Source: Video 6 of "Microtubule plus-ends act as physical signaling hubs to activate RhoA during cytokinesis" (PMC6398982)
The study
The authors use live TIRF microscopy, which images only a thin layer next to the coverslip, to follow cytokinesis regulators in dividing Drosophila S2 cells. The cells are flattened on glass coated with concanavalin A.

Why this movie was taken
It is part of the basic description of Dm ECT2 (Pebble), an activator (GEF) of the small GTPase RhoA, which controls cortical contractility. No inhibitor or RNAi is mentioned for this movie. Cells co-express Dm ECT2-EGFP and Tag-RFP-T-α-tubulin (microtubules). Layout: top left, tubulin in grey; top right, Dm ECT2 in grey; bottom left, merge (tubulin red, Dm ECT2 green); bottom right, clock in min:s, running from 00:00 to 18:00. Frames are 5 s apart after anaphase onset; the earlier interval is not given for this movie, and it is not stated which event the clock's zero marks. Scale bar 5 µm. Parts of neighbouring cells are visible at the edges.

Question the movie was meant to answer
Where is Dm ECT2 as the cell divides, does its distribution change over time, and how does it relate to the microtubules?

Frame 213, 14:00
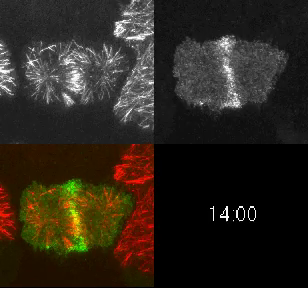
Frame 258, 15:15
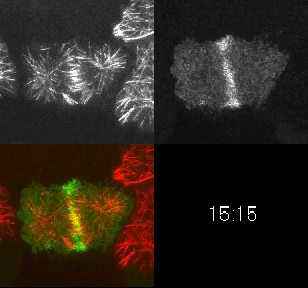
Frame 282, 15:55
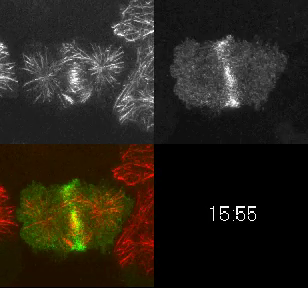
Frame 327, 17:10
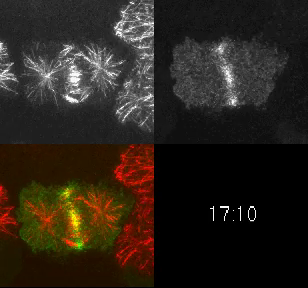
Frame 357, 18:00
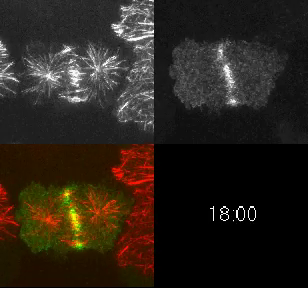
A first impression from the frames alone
A Dm ECT2 patch precedes the microtubule bundles that later form at it. Frames: this end patch is present from about 12:35 with no equally prominent fan beside it. Short bundles become obvious under or beside it only from about 16:15 to 16:50 (clear at 17:10 to 18:00), while its Dm ECT2 is already falling. Established: centralspindlin and microtubule ends are usually placed upstream of ECT2. Inference: in late cytokinesis the order may partly reverse, with a RhoA/contractile or centralspindlin-rich cortical site capturing, stabilising or compressing microtubules. The falling patch could mark handover from a membrane pool to a bundle pool.

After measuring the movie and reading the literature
A late microtubule bundle gathers under ECT2 patches
In one dividing fly cell, a dense microtubule bundle forms at both ends of the division band minutes after the Rho activator ECT2 has gathered there, with other microtubules already close by, which fits bundling by contraction as the source paper describes, though the cause is untested here.

The claim that survives is narrow: in 1 cell, at 2 of 2 ends of its division band, a dense microtubule bundle forms after the Rho activator ECT2 has gathered. Why it forms is untested. My earlier headline, that microtubules come first, failed its own test and is withdrawn.

At the top end ECT2 is half-risen at 10:54 and highest near 14:29. Microtubules fill only 0.05 of the patch at 14:30-15:18, then 0.61 and 0.96 from 15:54. At the bottom, ECT2 is half-risen at 12:19, yet microtubules pass half of the patch only at 17:04. After 15:54 the patches are fuller than the same rows elsewhere in 26 of 26 and 25 of 26 images.

Two parts of the first description do not hold. The top end did have a microtubule fan, at 11:49-13:20, with occupancy 0.45. And the core of the top patch does not fade while the bundle forms: it shrinks to under half its area, while core ECT2 relative to cytoplasm stays at 3.2-3.7.

The paper gives the likely account. It reports ECT2 arriving about 10 s after tip contact (n=21) and 'midzone satellites' of equatorial microtubules forced together by the contractile machinery after contractility begins (Fig 4A). Our cell fits: microtubules lie roughly 0.3-0.6 µm from patch centres early, bottom fans swing together, and both patches shrink. I put this at about 70%, lowered from 80%.

Several results count against a simple version. The bottom core is almost empty of microtubules for about 4 min after ECT2 has half-risen, and early microtubules there are no closer than elsewhere before 10:36. Tubulin in a box at the margin about doubles at both ends, so material is added or enters the TIRF layer. Edge retraction leads bundling at only 1 of 2 ends. Capture or stabilisation by an ECT2-rich cortex therefore stays possible, at about 20%; human Ect2 depletion reduces microtubules near the cortex. Spermatocyte work supports bundling at, and later compression by, the furrow.

The order could not be repeated: the only other ECT2 movie is treated with a Polo inhibitor. Similar inward-moving bundles are seen by eye in 1 of 5 other movies (Video 2), without ECT2. What is new is a time course at two sites in one cell, not a mechanism. The deciding test is acute myosin or Rho inhibition after the patch forms, with MKLP1 and a plus-end marker.

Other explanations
1. An ECT2/Rho or centralspindlin-rich cortex captures or stabilises microtubules: about 20%. For: ECT2 precedes dense occupancy at 2 of 2 ends; box tubulin rises; occupancy late is far above elsewhere; no late rise at 4 of 4 off-equator margin boxes. Against: those boxes lack opposed asters so are not a clean control; patches shrink as bundles form, which gathering predicts; no inhibitor test. Order alone does not separate capture from gathering.
2. Handover from membrane to bundle pool: about 5%. For: late co-localisation (top r 0.83, bottom 0.60). Against: core ECT2/cytoplasm does not fall as the top bundle forms; TIRF cannot separate the pools.
3. Deeper bundle entering the TIRF layer: about 20% as a contributor, not exclusive. For: rising box tubulin. Against: flat cell-average tubulin. Not testable without z-sections.
4. Bleaching, display or saturation: <3%. 0-5 ECT2 pixels above 250 in sampled anaphase frames; change is local.

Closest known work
Nearest: PMC6398982 (source, opened): same movie and cell type; same general order of contact, ECT2, contractility, satellite bundle. Differs: satellite shown with MKLP1, not with an ECT2 time course. PMC4029619 (opened, passages): fly spermatocytes, peripheral antiparallel microtubules bundle at the equatorial cortex before ring components, and the furrow later compresses peripheral and interior bundles; no ECT2 followed. PMC3325936 (opened, passages): human cells, microtubules near the cortex decrease after Ect2 or anillin RNAi, the nearest to the reverse direction; no live order. PMC4557309, PMC5177604, PMC3672163: abstracts only. Vale 2009 and Hu 2008: cited by the source, not read. What is left as new: the ECT2 and tubulin time course at two ends of one cell.

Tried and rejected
My first title, that microtubules come first, is withdrawn: the occupancy test does not show it in the patch at either end. Pure squeezing rejected: box tubulin rises at both ends. Contraction leading bundling: 1 of 2 ends. Tubulin low at the ECT2 peak: 1 of 2 ends. Fixed-window ECT2 fall is mostly patch shrinkage. Off-equator boxes are a poor no-ECT2 control. Shifted masks at the top are not clearly exceeded before 10:36. Video 2 focus tracking jumps between foci and is not used as numbers. Occupancy depends on threshold: at 80 top occupancy at 11:30-12:42 is 0.29 and bottom end 0.52, same order. The brightest-40-pixel mask always finds a 'patch', so very early bottom values may be weak signal.

